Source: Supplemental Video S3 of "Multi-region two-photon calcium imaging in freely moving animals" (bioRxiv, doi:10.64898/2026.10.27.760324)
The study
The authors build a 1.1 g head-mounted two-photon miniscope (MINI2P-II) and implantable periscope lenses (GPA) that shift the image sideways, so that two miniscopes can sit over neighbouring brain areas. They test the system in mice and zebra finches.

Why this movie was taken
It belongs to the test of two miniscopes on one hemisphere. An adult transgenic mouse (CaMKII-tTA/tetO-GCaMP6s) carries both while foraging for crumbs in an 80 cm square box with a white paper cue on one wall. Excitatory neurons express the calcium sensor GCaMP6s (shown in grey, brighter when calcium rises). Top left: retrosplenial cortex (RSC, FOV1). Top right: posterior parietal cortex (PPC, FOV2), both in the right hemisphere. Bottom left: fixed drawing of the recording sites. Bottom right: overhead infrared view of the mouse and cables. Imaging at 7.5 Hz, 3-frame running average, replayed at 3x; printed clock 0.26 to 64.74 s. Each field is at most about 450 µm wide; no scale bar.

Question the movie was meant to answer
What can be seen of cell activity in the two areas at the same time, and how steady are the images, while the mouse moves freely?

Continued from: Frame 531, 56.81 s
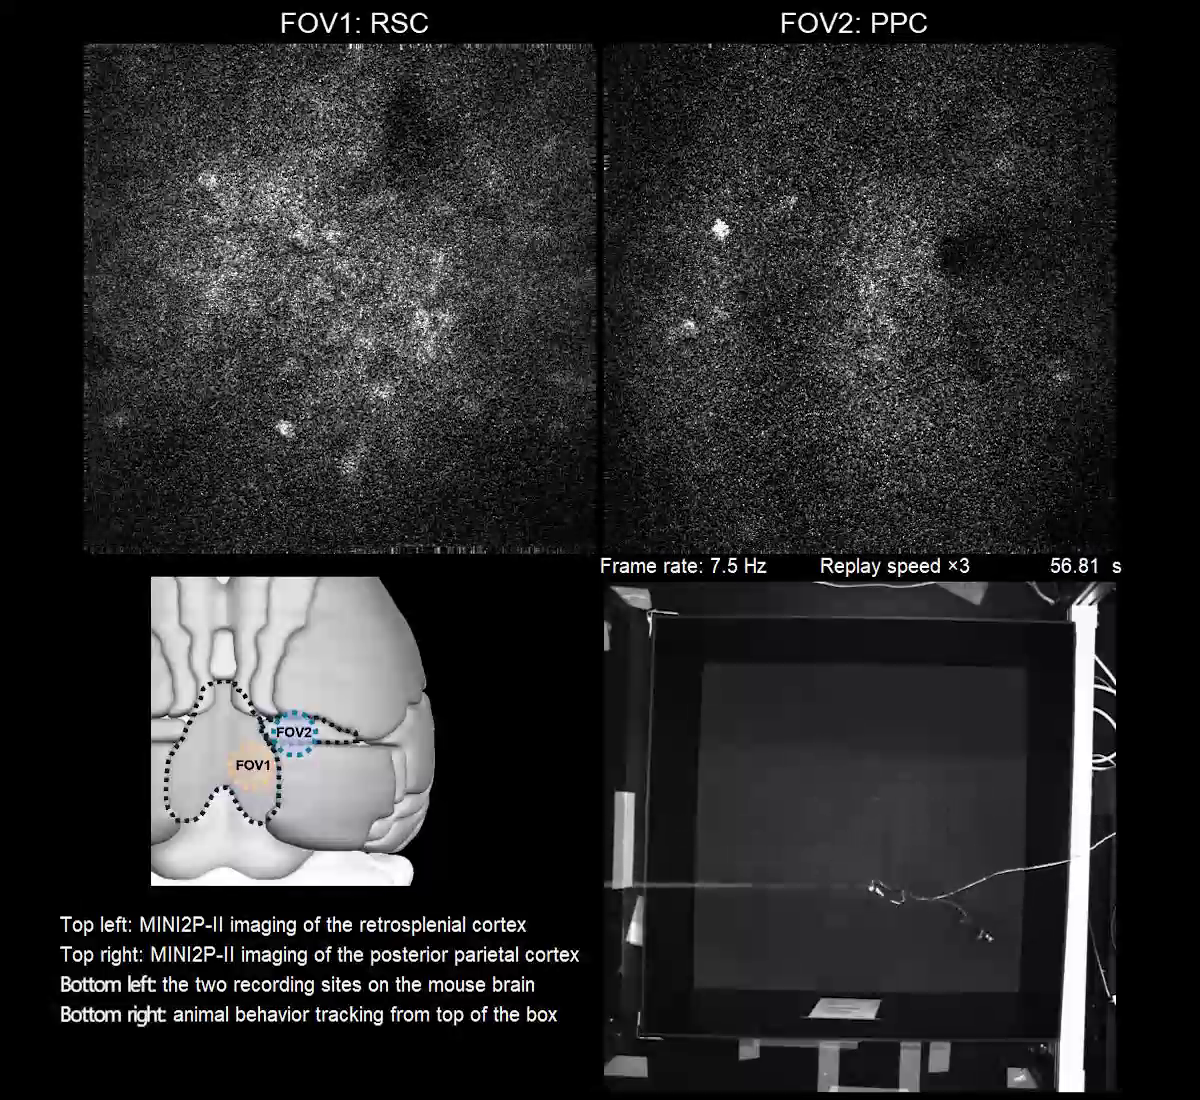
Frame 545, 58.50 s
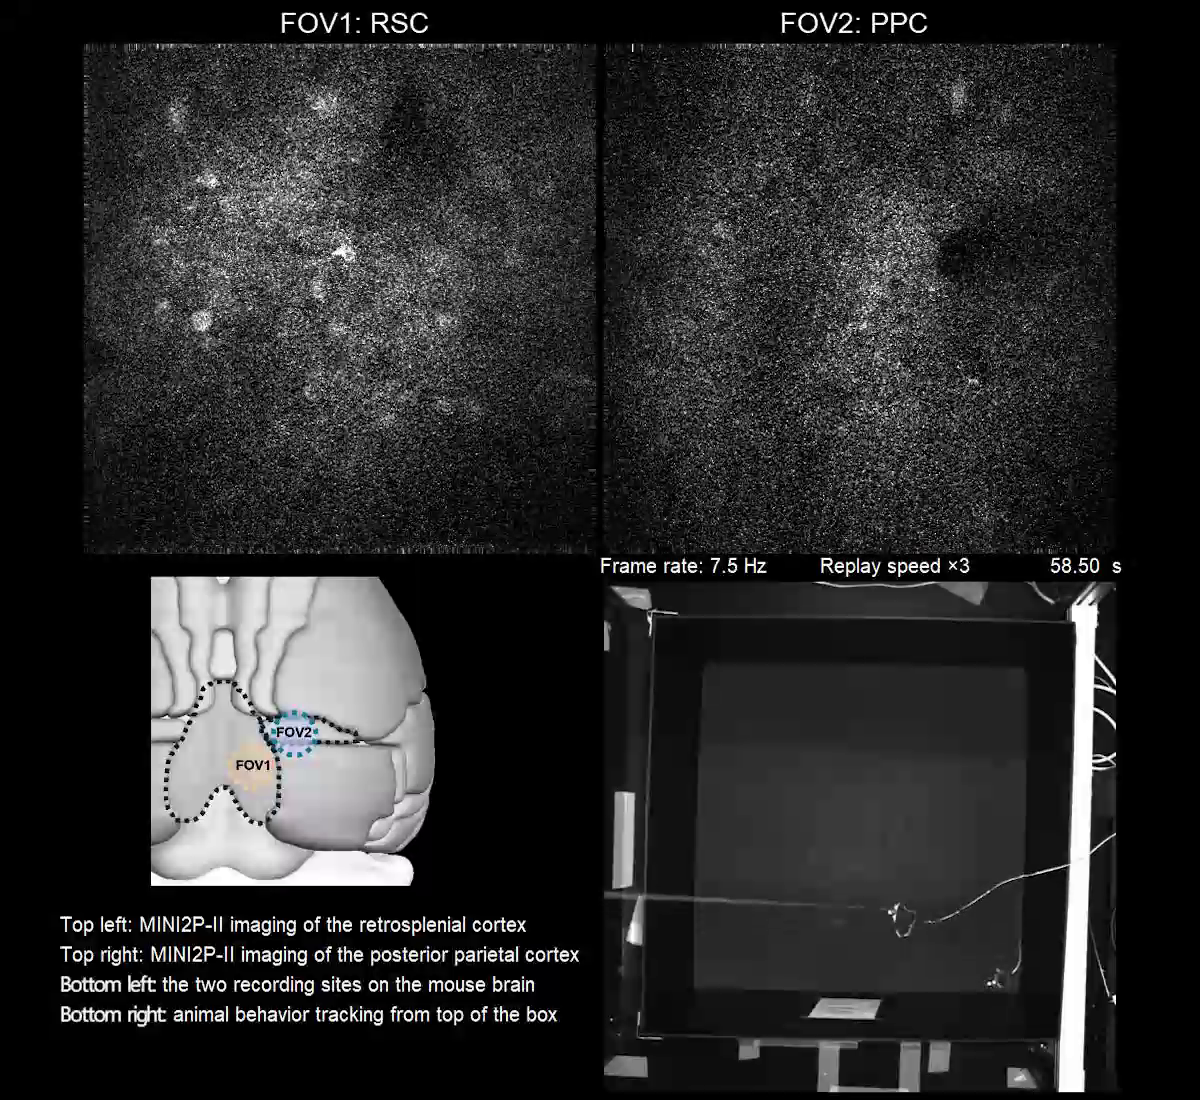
RSC passes activity through another series of neurons as the mouse walks into the corner beside the cue wall and turns there. An upper soma on the side away from the vessel is brightest around 57.1-57.6 s and then eases, while the low neuron that had flared fades, probably because its burst ended. By 57.46 s a soma with a dark centre, as expected from nuclear exclusion of GCaMP6s, becomes clear nearby. A thin process, probably a dendrite, lights up separately and dims over the next second, with no soma visibly attached. Another far-side soma brightens by 57.7-58.0 s and stays bright, whereas a central neuron flares only by 58.50 s. These staggered time courses suggest separate bursts, but the RSC vessel shadow and a small dark structure lose contrast for a moment near 57.3 s, so a brief focus shift may have helped bring the dark-centred soma and the process into view.

PPC's intense soma far from the vessel fades to about half by 57.9 s and is faint by 58.5 s, a decline that calcium clearance and GCaMP6s decay can explain [PMC4177405]. One soma well away from the vessel appears by 57.46 s and persists.

The mouse swings from facing the side wall toward the cue wall between about 57.3 and 57.6 s and faces along the cue wall by 58.5 s. Heading, head rotation or position could therefore contribute to the RSC changes.

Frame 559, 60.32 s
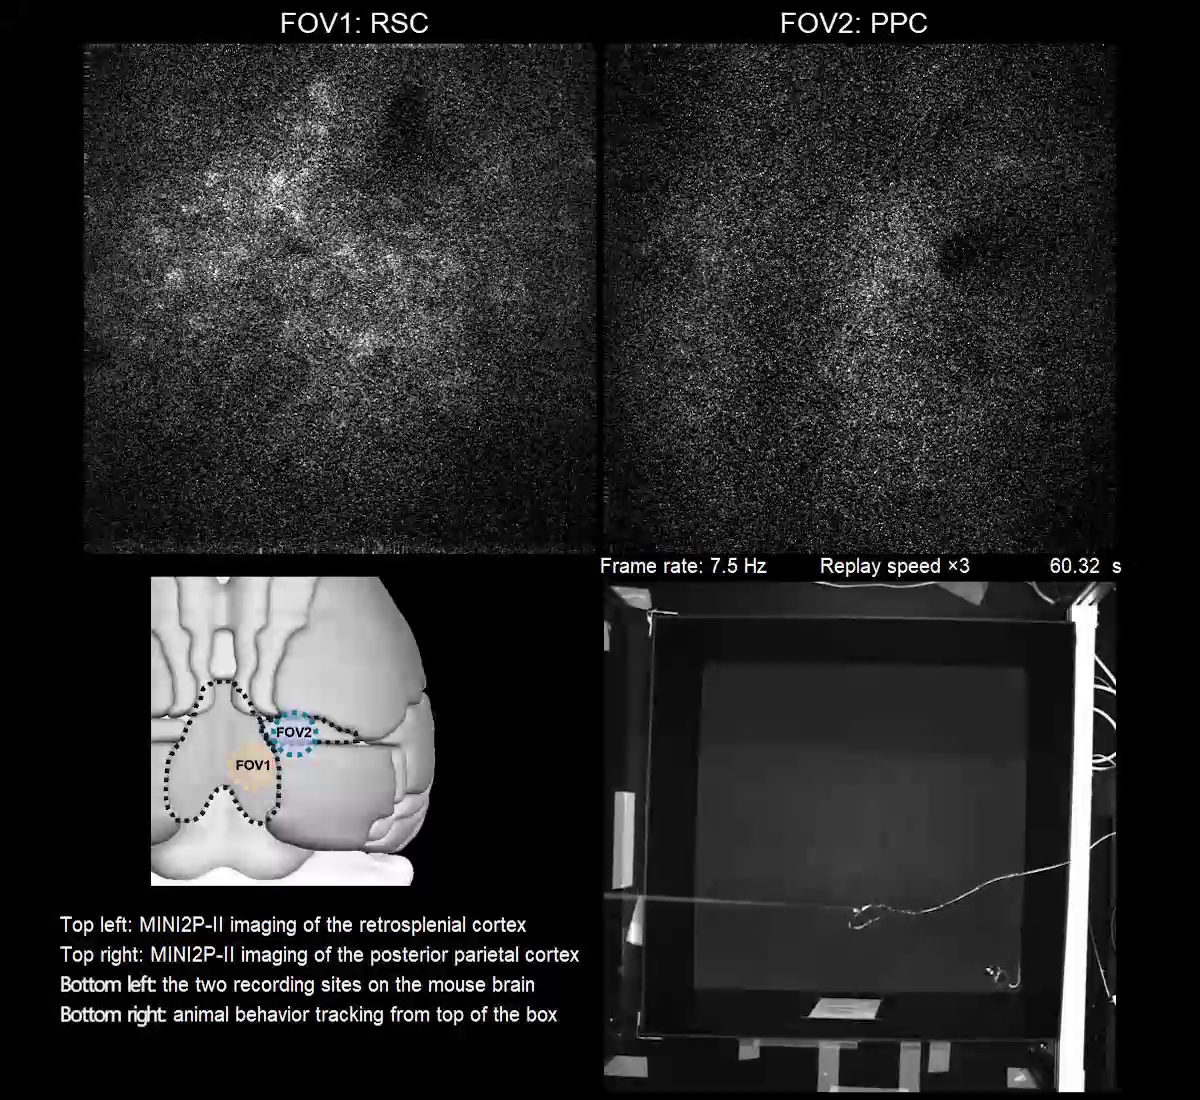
RSC exchanges one active group of neurons for another, while PPC falls almost silent. The central RSC neuron that flared at 58.50 s dims from 59.15 s, and the persistent far-side soma fades more slowly, nearly gone by 60.06 s, as expected if their burst firing ended. A lower mid-field neuron appears at 59.15 s, is brightest around 59.4-59.7 s and then weakens, which suggests a brief burst. A small cluster in the upper part of the field brightens from 59.41 s and still glows at 60.32 s.

A small dark structure beside this cluster, probably a vessel, has been visible since the first seconds and stays in place. It therefore marks the same tissue rather than a new plane, and the exchange is better explained by firing than by a focus change.

In PPC, the soma well away from the vessel disappears by about 59.4 s and no clear replacement follows.

The mouse, now in the corner beside the cue wall, turns its head from along the wall toward the interior, mostly by 59.15 s, and then holds still. Head rotation or the new heading could help recruit the RSC cells, though the cluster brightens only as the turn ends.

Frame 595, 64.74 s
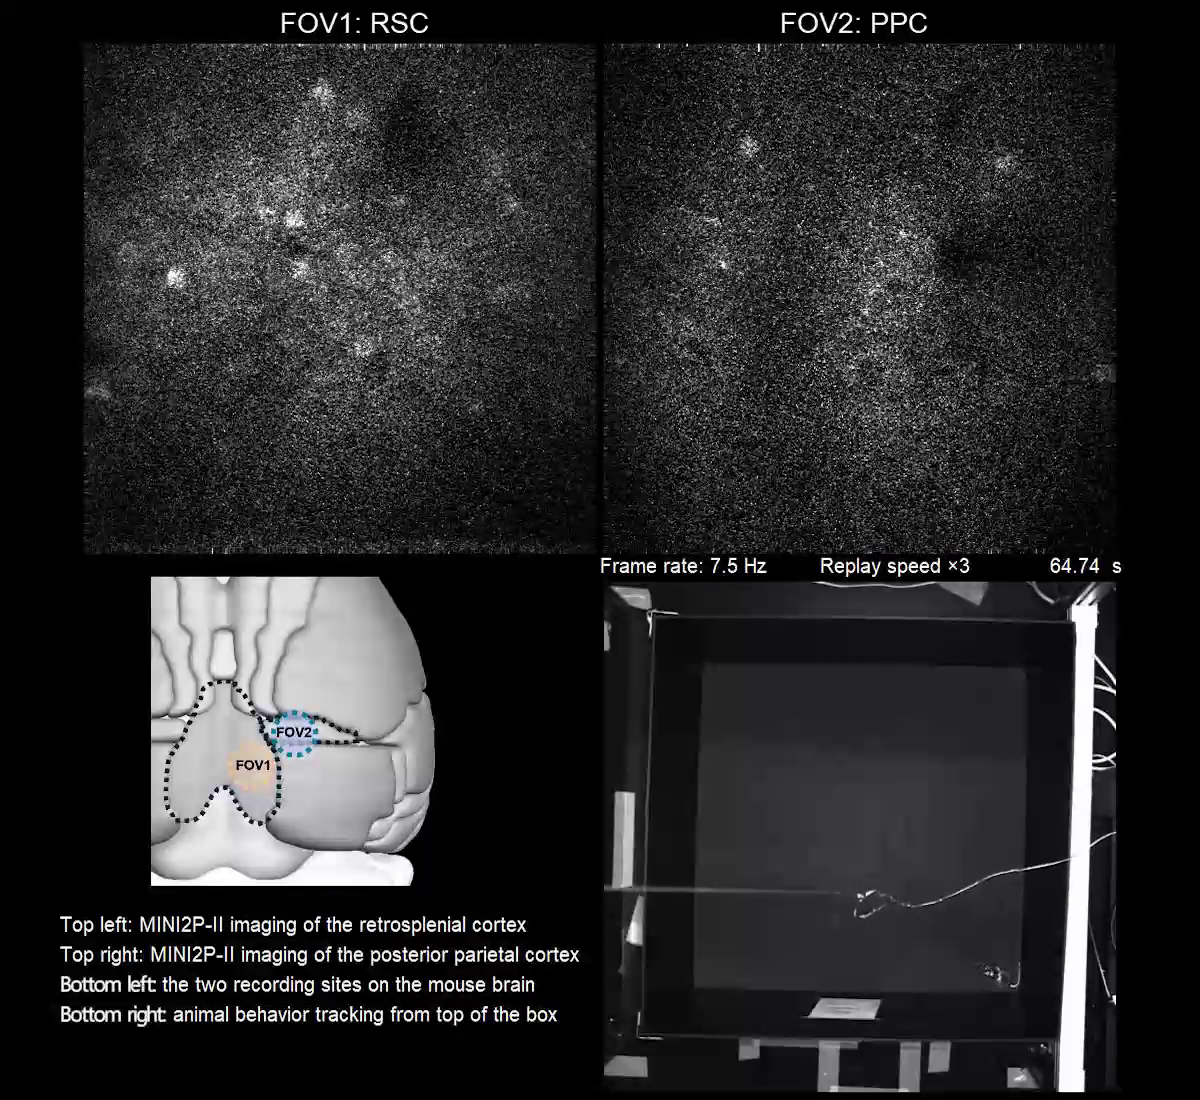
RSC builds another large active group while the mouse stays in the corner with little net movement, so walking across the box is unlikely to be the trigger. A neuron on the vessel side flares by 61.10 s as a thin process lights below it, where one elongated member of the earlier row lies; the process is probably a dendrite and dims by 61.75 s. By 62.53 s several dispersed somata are bright, including one far to the side away from the vessel, two flanking the small dark structure in the middle of the field, and one lower down. The group is strongest around 62.8-63.3 s. The lower and vessel-side cells then fade, whereas the far-side neuron and the two central somata remain visible to 64.74 s, the far-side cell most strongly, probably through further bursts.

PPC briefly recruits a few cells near its vessel at 61.75 s, loses most of them, and has several separate somata active again by 64.74 s as RSC wanes.

The vessel shadow and the small dark structure in RSC stay put and keep their contrast while the group lights up, so a focus change is unlikely to have produced it. Small head movements, planning or internal input could drive it.

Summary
RSC and PPC each light up small, changing sets of excitatory neurons as the mouse forages. Firing lets calcium in, and GCaMP6s brightens for a second or more. RSC is the more continuously active area. Its bright neurons often replace one another within about 1-3 s from the start (0.5-5.6 s) to the end, usually at staggered times, and many fire again later. It falls nearly quiet at 22.5 s, with one cell still moderately bright, while the mouse barely moves, then recruits many cells by 25.1-26.4 s as movement resumes. It rebuilds another large group near 63 s with little net movement. PPC is sparser and more episodic: one neuron fires probable intense bursts by 11.3, 17.5 and 26.9 s and takes part in several later episodes, several cells alternate from 27.4 to 32.1 s, PPC falls nearly silent at 34.06 s, and others fire in turn by 36.66 s. The areas sometimes recruit together (40-43 s, or within about half a second near 53 s) but often diverge. Some RSC changes accompany turns or walking, while others precede them or occur during near-stillness.

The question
The movie partly answers it. Individual somata, and some dendrites, are visible in both areas at once during free movement, most clearly at 11.70 s. RSC shows more active cells than PPC (34.06 and 49.27 s), though expression or optical access could contribute. The displayed images are laterally very steady: both fields shift by about a micrometre or less from 0.26 to 64.74 s, and RSC somata seen at 0.26 s reappear in place at 49.27 s, after walks and turns. The frames may already have been aligned before display, because narrow filled strips come and go at the RSC edge, so this need not measure raw tissue movement. Focus is less certain: RSC vessel contrast drops briefly near 49 and 57 s, but the vessel shadows and a small dark structure are visible near the start and at the end. The movie gives no activity traces, so it cannot establish coupling between areas or tuning to behaviour.

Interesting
1. One PPC neuron lights its dendrites strongly at 11.3 s and more weakly at 17.5 and 26.9 s. After the first burst the processes fade within about a second while the soma stays bright for seconds. This suggests bursts invading the dendrites to different degrees, with faster dendritic clearance and continued somatic firing. Dendritic GCaMP6s transients are faster than somatic ones in other cortical neurons [PMC6974354]. I am fairly confident of the bursts, less of their cause. Faster imaging at several depths, with a voltage sensor, would test it.

2. Some RSC recruitment precedes or starts with clear turns (7.5-8.3, 32.8-33.5, 36.5-36.9 and 49.5 s). It could reflect turn preparation, unrelated position input, or small head rotations, since many mouse RSC neurons encode angular head velocity [PMC8823706]. Confidence is low. Head-mounted inertial tracking over many turns, with shuffled controls, would separate these.

3. Thin RSC processes light up without a visible soma (3.4 and 57.5 s). They could be dendrites of firing cells outside the focal plane, or local dendritic calcium events; at 57.5 s a brief focus shift may have helped reveal one. The first is more likely, and confidence in the second is low. Volumetric imaging with sparse labelling would link each process to its soma.

